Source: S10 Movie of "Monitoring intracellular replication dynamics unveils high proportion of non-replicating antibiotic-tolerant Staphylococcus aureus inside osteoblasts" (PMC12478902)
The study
The authors infect the human osteoblastic cell line MG-63 with fluorescent S. aureus, follow single host cells by automated spinning-disk confocal microscopy, and test how the bacteria behave inside the cells with and without the antibiotics rifampicin and ciprofloxacin.

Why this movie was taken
It belongs to the ciprofloxacin experiments, here at the clinical bone concentration (2 µg/mL). Host cells are labelled with CellTracker Red (red). The bacteria, strain SH1000, carry constitutive GFP (green); the green area is used as a measure of bacterial population size. Before infection they were also stained with eFluor-450 (blue), a dye that is not renewed and is halved at each bacterial division. After 2 h of co-incubation, lysostaphin was added to kill extracellular bacteria, together with ciprofloxacin; this is time zero, and both were kept on throughout. Single merged panel, one image per hour, clock in hours post-infection (hpi), 1 to 24 hpi. Scale bar 10 µm.

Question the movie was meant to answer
Under ciprofloxacin, do the bacteria inside an osteoblastic cell change in number over 24 h, when and how, and what happens to the host cell?

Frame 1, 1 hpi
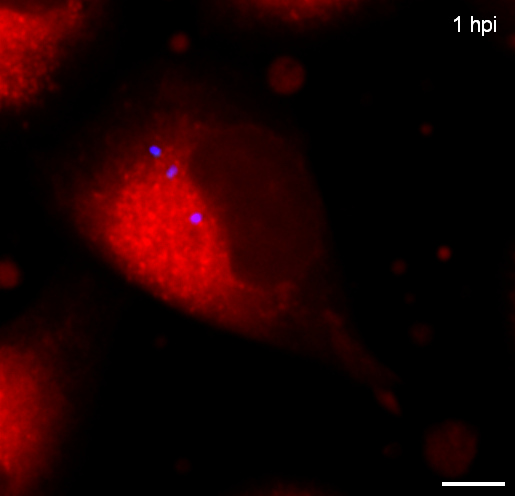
The osteoblastic MG-63 cell is carrying a small founding population of S. aureus, seen as three separate eFluor-450-rich bodies in the cytoplasm beside the nucleus. Each is about 1.5–2 µm across, so probably one coccus or a pair still joined. In other work, osteoblasts take up S. aureus when its fibronectin-binding proteins bridge to host α5β1 integrin. The bacteria then sit in phagosomes that acidify and fuse with lysosomes, where they may be killed, persist, multiply or escape to the cytosol. No membrane marker shows the compartment here.

Lysostaphin, a large enzyme that enters host cells poorly, removes extracellular bacteria and limits reinfection. Ciprofloxacin does enter, and blocks DNA gyrase and topoisomerase IV, though acidic pH weakens it. The experiment asks whether it kills, halts or merely delays these bacteria.

At 1 hpi the bacteria retain strong eFluor, as expected if they have divided little since staining, while GFP is barely discernible in the merge; that alone does not show they are inactive. The host looks intact: it is spread, with a tapering extension, CellTracker concentrated in the thick perinuclear cytoplasm, and a large, smooth, weakly labelled nucleus. Rounded CellTracker-positive bodies outside are probably fragments shed by other cells.

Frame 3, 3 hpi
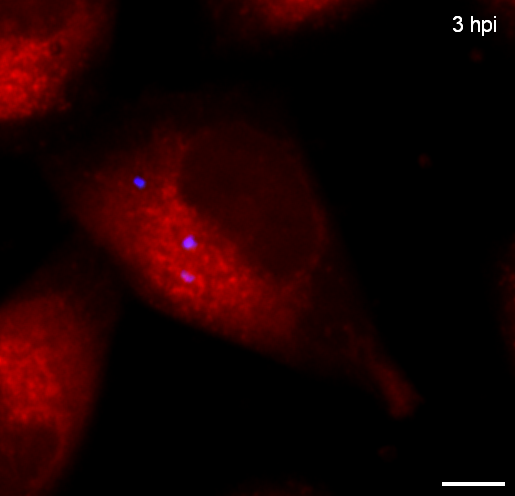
The small intracellular population is being held rather than growing: three eFluor-450-rich bodies are present at 1, 2 and 3 hpi, with no new foci and no steady loss of the dye that repeated division would halve. One body has become broader and angular, and another looks paired and fainter, so an occasional division, or cocci turning into view, cannot be excluded. In broth S. aureus would manage several doublings in this time. The stasis fits ciprofloxacin action, but also bacterial lag or phagosomal stress, and neither dye tells living cocci from dead ones.

The bacteria have shifted several micrometres through the perinuclear cytoplasm and changed spacing. S. aureus is non-motile, so the host probably carries them, perhaps in vesicles moved along microtubules, as well as by its own reshaping.

The osteoblast remains spread, with an intact nuclear outline and a remodelling extension tip. Its CellTracker signal is weaker and more textured, mainly after the first hour, probably from flattening or a focus shift rather than leakage.

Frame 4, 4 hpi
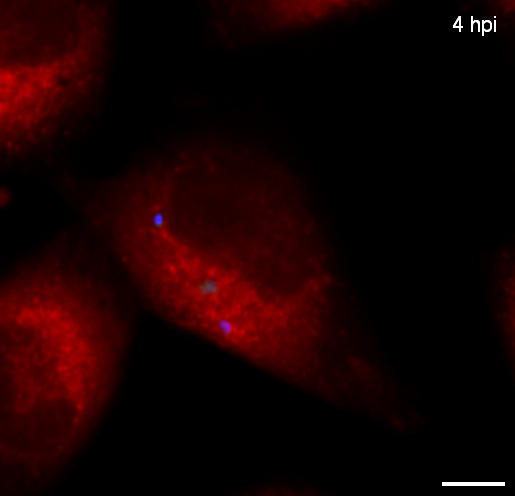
The three founders now diverge: one S. aureus body has probably begun to divide under ciprofloxacin while the other two remain undivided or nearly so. It has become a lobed cluster about 2.5 µm across, in which GFP has about doubled since 3 hpi and eFluor-450 has fallen more than threefold, as expected in part when cocci share out old dye while making new GFP. Its place between its two neighbours matches the bright, angular body of 3 hpi, and the fainter, paired body keeps its eFluor undiminished, so it is most likely that angular founder. One doubling should only halve the dye in each coccus and leave the total unchanged, so more divisions, daughters outside the optical plane or shed dye must add to the loss. Lysis alone would not explain the gain in GFP.

The neighbours stay compact and eFluor-rich, but the one beside the nucleus also becomes brighter in GFP, so it is probably metabolically active even if it has not divided. Uneven drug exposure, compartment pH or lag could separate the founders.

The osteoblast has drawn in its upper margin and shifted with its nucleus, carrying the bacteria along. It remains spread, with no blebbing.

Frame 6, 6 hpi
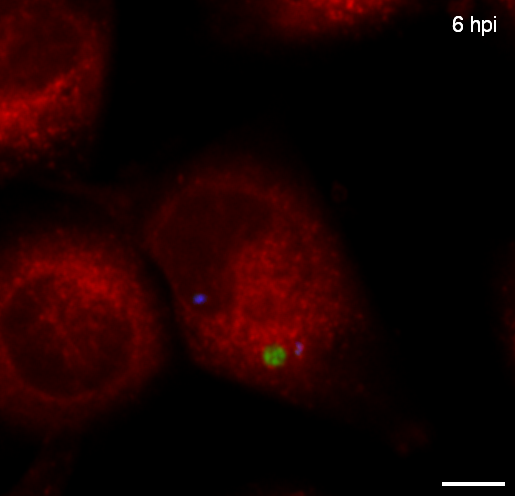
One S. aureus founder has now clearly become a growing microcolony despite ciprofloxacin, confirming the division suspected at 4 hpi. Its cluster widens from about 2–2.5 to 3–3.7 µm, at least a 2.5-fold gain in area that is faster in the first hour than in the second. Total GFP rises about fivefold and eFluor-450 fades out, as repeated division would dilute it. Drug-induced swelling of a single coccus would not readily give this lumpy body. The cluster stays compact and round, probably because daughters remain attached after dividing in successive planes, perhaps within a stretching vacuole; the vacuole is not labelled. Growth this early suggests local drug tolerance, weak exposure or a few divisions completed before the drug takes full effect, rather than a newly selected mutant, though the movie cannot tell.

The founder beside the nucleus remains compact and eFluor-rich. The third, now close to the microcolony, looks smaller, paired and dimmer at 6 hpi without a clear GFP gain, so division, damage or defocus are all possible.

The osteoblast's nucleus and cytoplasm have rearranged, but the cell remains spread, with no visible sign of toxicity.

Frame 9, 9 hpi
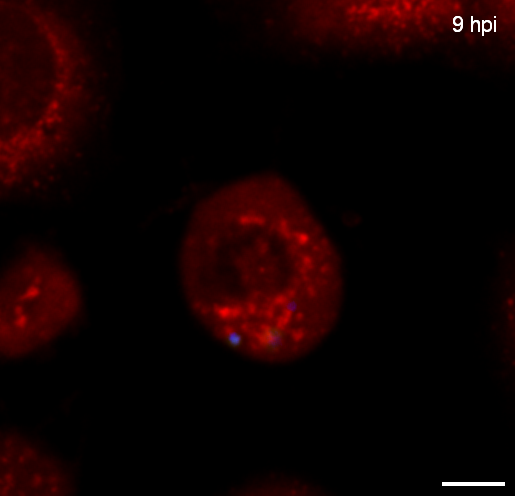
The microcolony has almost stopped expanding, and the osteoblast abruptly rounds up, most likely to divide. At 7 hpi the cluster is no larger than at 6 hpi, with only slightly more GFP; at 8 hpi, with the host still spread, it is patchy and dimmer, and by 9 hpi only a faint, diffuse trace remains. The founder near the nucleus loses most of its eFluor at 8 hpi and regains it at 9 hpi. Dye that is not renewed cannot recover, so the optical plane has shifted relative to the bacteria and defocus probably explains much of the colony's fading too. Lysis from delayed ciprofloxacin damage cannot be excluded.

That same founder has about twice the GFP it had at 6 hpi and looks paired at 7 hpi while keeping most of its eFluor, which fits an active bacterium that has divided once at most. The third regains eFluor at 7–8 hpi, so its dimness at 6 hpi was probably defocus or orientation. Of two weak eFluor bodies visible at 9 hpi, either could be it.

Between 8 and 9 hpi the host withdraws its extensions and becomes a smooth oval. Its organelles clump, and its large interphase nucleus gives way to a dark, irregular ring about 12 µm across around a brighter centre. Condensed chromosomes excluding CellTracker in prometaphase would look like this; DNA is not labelled. The cell retains CellTracker without obvious blebbing.

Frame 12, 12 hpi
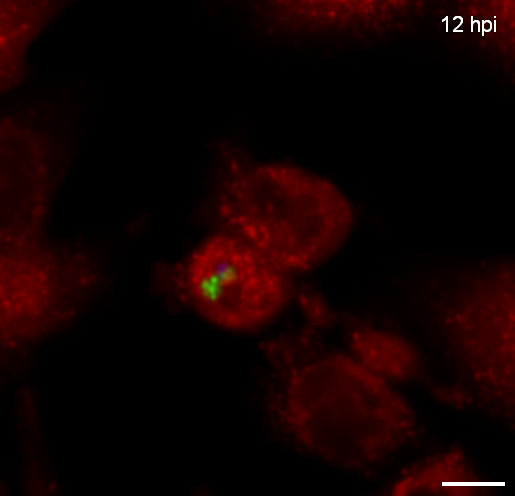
The osteoblast has most likely completed mitosis, and one daughter has inherited all the *S. aureus* visible here. At 10 hpi the host is fully round, with no nuclear outline and its CellTracker-rich organelles gathered into clumps. At 11 hpi it elongates, and by 12 hpi two abutting cells occupy its place, with finely dispersed organelles and a nuclear outline re-formed in at least the larger one. This orderly sequence argues against early death, although the furrow itself fell between hourly images. Clumped, non-motile cocci would naturally segregate together; bacteria outside the optical plane of the sister cannot be excluded.

The microcolony has survived its host's division: bright GFP returns at 11 hpi, and at 12 hpi a lobed, eFluor-poor cluster about 3–4 µm across resembles that of 6 hpi, so defocus in the rounded cell explains most of its disappearance. This indicates survival of the colony without clear net expansion under ciprofloxacin. An eFluor-retaining body and a weak GFP body of a few lobes lie alongside; their identities among the founders are now uncertain.

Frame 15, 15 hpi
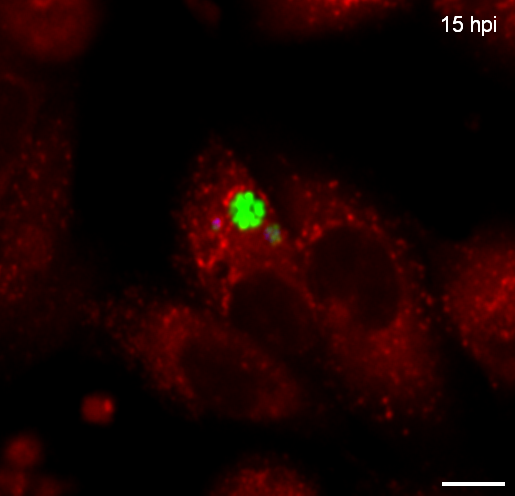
The S. aureus microcolony has resumed clear expansion under ciprofloxacin, so the plateau since 6 hpi was a pause, or growth partly hidden by defocus, rather than a lasting halt. The cluster widens from about 4 µm at 12–13 hpi to 5–5.5 µm at 14 hpi and 6 µm at 15 hpi, roughly doubling in area over the last two hours. GFP intensifies, and more cocci bulge from the edge. Refocusing or swelling may add to this, but the extra cocci point to division, probably by a drug-tolerant or poorly exposed lineage.

Two eFluor-retaining bodies persist beside it. One stays small, with little GFP. The other is now a granular cluster of about four GFP-positive lobes, larger than any founder was, while still carrying eFluor, so it has probably divided once or twice. It is most likely the founder from beside the nucleus, which had already gained GFP before mitosis, though it could not be followed through the rounded stage. Three bacterial groups again match the original three founders.

Both daughter osteoblasts respread, with large, smooth nuclei and a cleft between them, confirming mitosis. All visible bacteria remain in one daughter. CellTracker-rich organelles crowd around the colony, though no vacuole membrane is resolved, and this cell shows no blebbing or collapse.

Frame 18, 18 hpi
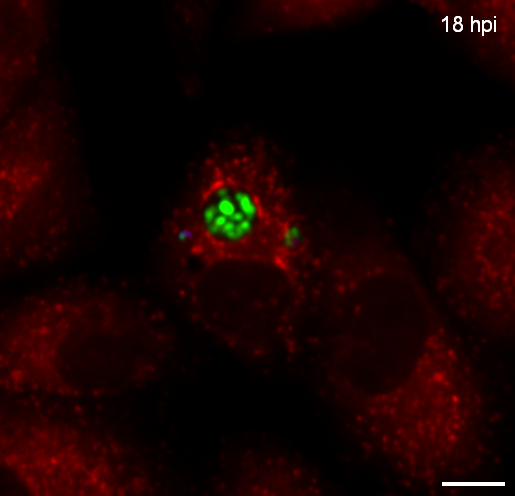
The S. aureus microcolony is still enlarging under ciprofloxacin, but now it is also loosening. The cluster's outline widens from about 6–6.5 µm at 15–16 hpi to about 8 µm at 17–18 hpi. The cocci, previously packed, now lie apart across a round, CellTracker-poor space, about 9 µm wide at 18 hpi and bordered by host organelles. This strengthens the case for a distended vacuole, though its membrane is unlabelled. Its enlargement therefore overstates bacterial multiplication.

GFP-bright bodies differ in size, some reaching about 2 µm, larger than a normal coccus. Ciprofloxacin may contribute: in other work with mitomycin C, DNA damage triggers the SOS response, whose inhibitor SosA blocks S. aureus division while cells keep growing [PMC6851548]. But unresolved pairs and GFP bright enough to saturate the image also make bodies look larger, so swelling is only a possibility.

Of the two companions, the one nearer the neighbouring cell keeps its few GFP lobes without net gain since 15 hpi, so its division appears to have stalled. Its eFluor drops sharply at 16 hpi with no rise in GFP, which points to focus or orientation more than to division. The other stays small and eFluor-retaining, with a GFP-positive part at 18 hpi.

The infected osteoblast remains spread with an intact nucleus, despite a small bacteria-free vacuole near it.

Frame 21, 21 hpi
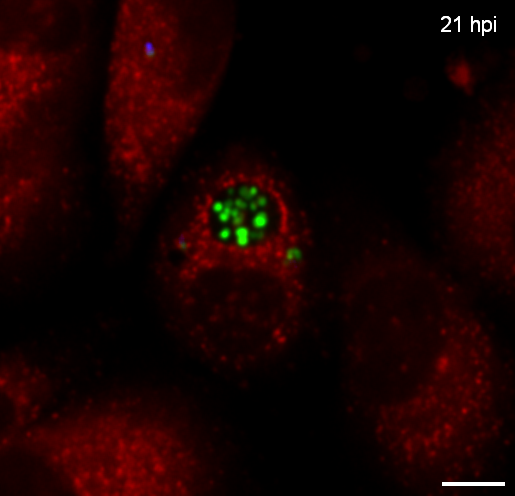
The host compartment is now expanding faster than the S. aureus visible inside it. The CellTracker-poor space widens steadily from about 9 to 10.5 µm across, with a curved rim of host organelles. Its cocci drift apart without a clear rise in number in this plane, and their GFP-positive area stays level. This supports a fluid-swollen vacuole, probably enlarged by membrane fusion and water influx, with the cocci still confined rather than loose in the cytosol. As the vacuole swells, one optical section samples a smaller share of it, so a modest rise in total number could be hidden. Many cocci are rounder and separate, a few near 2 µm and bright, others dim. Slowed division under ciprofloxacin fits, but dim cocci may be dying or out of focus.

The companion nearest the sister cell keeps its few GFP lobes with no net gain, while its faint eFluor varies from hour to hour. The other remains a small eFluor-retaining pair, arguing against repeated division.

Another osteoblast crawls in carrying an eFluor-rich body with little GFP, probably from a separate infection: little-divided bacteria under the same drug. The main host narrows somewhat as its sister moves away, but shows no rupture.

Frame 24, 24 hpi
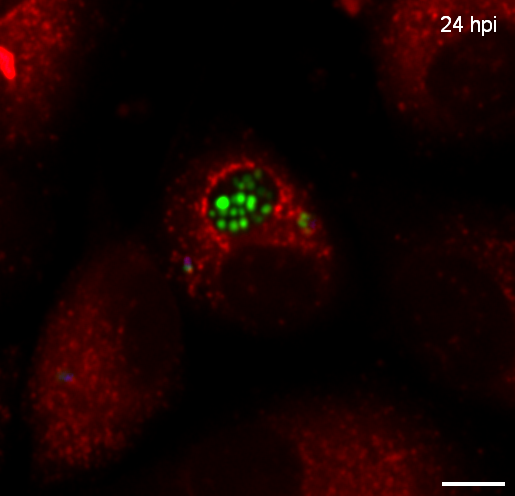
The S. aureus microcolony has reached an apparent plateau, and so has its compartment. The CellTracker-poor space stays about 10.5–11 µm across, holding roughly 15–20 resolvable cocci in plane with no clear rise. They change arrangement every hour yet stay within the curved organelle rim, as expected of bacteria loose in a fluid-filled vacuole. The brightest coccus is about 2 µm or slightly more across, which fits growth with blocked division under ciprofloxacin, although its saturated GFP exaggerates its size. Dim cocci may be dying or defocused, so neither killing nor complete arrest is shown.

The companion nearest the sister cell keeps the same few GFP lobes, with some eFluor beside them at 22 and 24 hpi, so it shows no further division. The other remains an eFluor-retaining pair. The body in the osteoblast migrating past dims more than twofold in eFluor at 22–23 hpi but gains no lasting GFP and forms no cluster, so defocus is likelier than division.

The main host remains spread with a smooth nucleus, and its small empty vacuole is no longer visible. Over 24 h, then, one of three founders multiplied in two phases, a second probably divided once or twice before stalling, the third barely divided, and the host survived and divided.

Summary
Three *S. aureus* founders enter ciprofloxacin treatment inside one osteoblast, and their fates diverge. From 1 to 3 hpi all retain eFluor-450, as expected with little division. At 4 hpi one becomes a lobed, eFluor-poor body with GFP, and by 6 hpi it is a compact microcolony about 3–3.7 µm across: division dilutes the old dye while new GFP is made. Expansion then nearly stops at 7 hpi, and defocus obscures 8–10 hpi. The osteoblast rounds up at 9 hpi, with a ring-like dark area suggesting condensed chromosomes, and has most likely divided by 12 hpi, with all visible bacteria in one daughter. The colony grows again to about 6 µm by 15 hpi. From 17 hpi its cocci separate inside an organelle-rimmed, CellTracker-poor space, probably a swelling vacuole, which reaches about 10.5–11 µm and levels off from 21 hpi. Some cocci look enlarged, consistent with continued growth while drug-damaged DNA blocks division, though unresolved pairs and saturated GFP could also explain it. A second founder probably divides once or twice by 15 hpi and then stalls; the third barely divides. The infected daughter stays intact to 24 hpi.

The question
Largely answered for this cell. Bacterial numbers do rise under ciprofloxacin, but mainly from one founder, which yields roughly 15–20 cocci resolvable in plane. Growth is clear at 4–6 hpi and 13–16 hpi, with an apparent pause between and no clear rise in number after about 18–20 hpi. The other two bodies still show some eFluor at 24 hpi, so drug exposure accompanies multiplication, brief division and near-stasis. The host divides (9–12 hpi) and its infected daughter survives without visible rupture. For comparison, the paper's fast-replicating S3 (also SH1000) and S5 (HG001) movies, whose captions name no antibiotic, show bright GFP area growing about 18-fold in 3 h and 30-fold in 4 h, followed within about two hours by loss of the host. This colony's area rises less than threefold over 13–16 hpi. That fits slowing by ciprofloxacin, but single cells that also vary without the drug cannot prove it. GFP area overstates number once cocci spread, while one optical plane hides others. Viability is unmeasured.

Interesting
1. Founders in one cytoplasm behave differently (4–24 hpi), so host-wide drug entry alone cannot explain their fates. The drug may not be the cause: in S3 and S5 too, one founder expands while others in the same cell stay eFluor-rich. In other work, including MG63 osteoblasts, *S. aureus* surviving antibiotics such as moxifloxacin inside host cells became non-dividing [PMC7198484]; the third founder resembles that, the colony does not. The divergence is fairly certain, its cause unknown. Test with pH and LAMP1 reporters, an SOS reporter, and regrowth after drug removal.

2. The space around the colony enlarges faster than visible bacterial number (17–21 hpi), and cocci rearrange within it. A fluid-filled vacuole is likely; it might alter drug access or contain the bacteria. In S5 the cocci instead stay packed in a growing, smooth oval until the host is lost. Confidence is moderate without a membrane label. Test with LAMP1 and a cytosolic-escape reporter such as a galectin or cell-wall-binding probe. Test the swelling with V-ATPase inhibition, which should limit it if it depends on proton pumping; PIKfyve inhibition itself dilates endosomes, reversibly with bafilomycin [PMC6150535].

3. One daughter inherits every visible bacterium (12 hpi), and clear expansion resumes after mitosis. Clumping or chance could explain the inheritance; with three foci, one-sided segregation is not improbable. A link between mitosis and growth is speculative. Test with z-stacks of many divisions and with cell-cycle-arrested hosts.

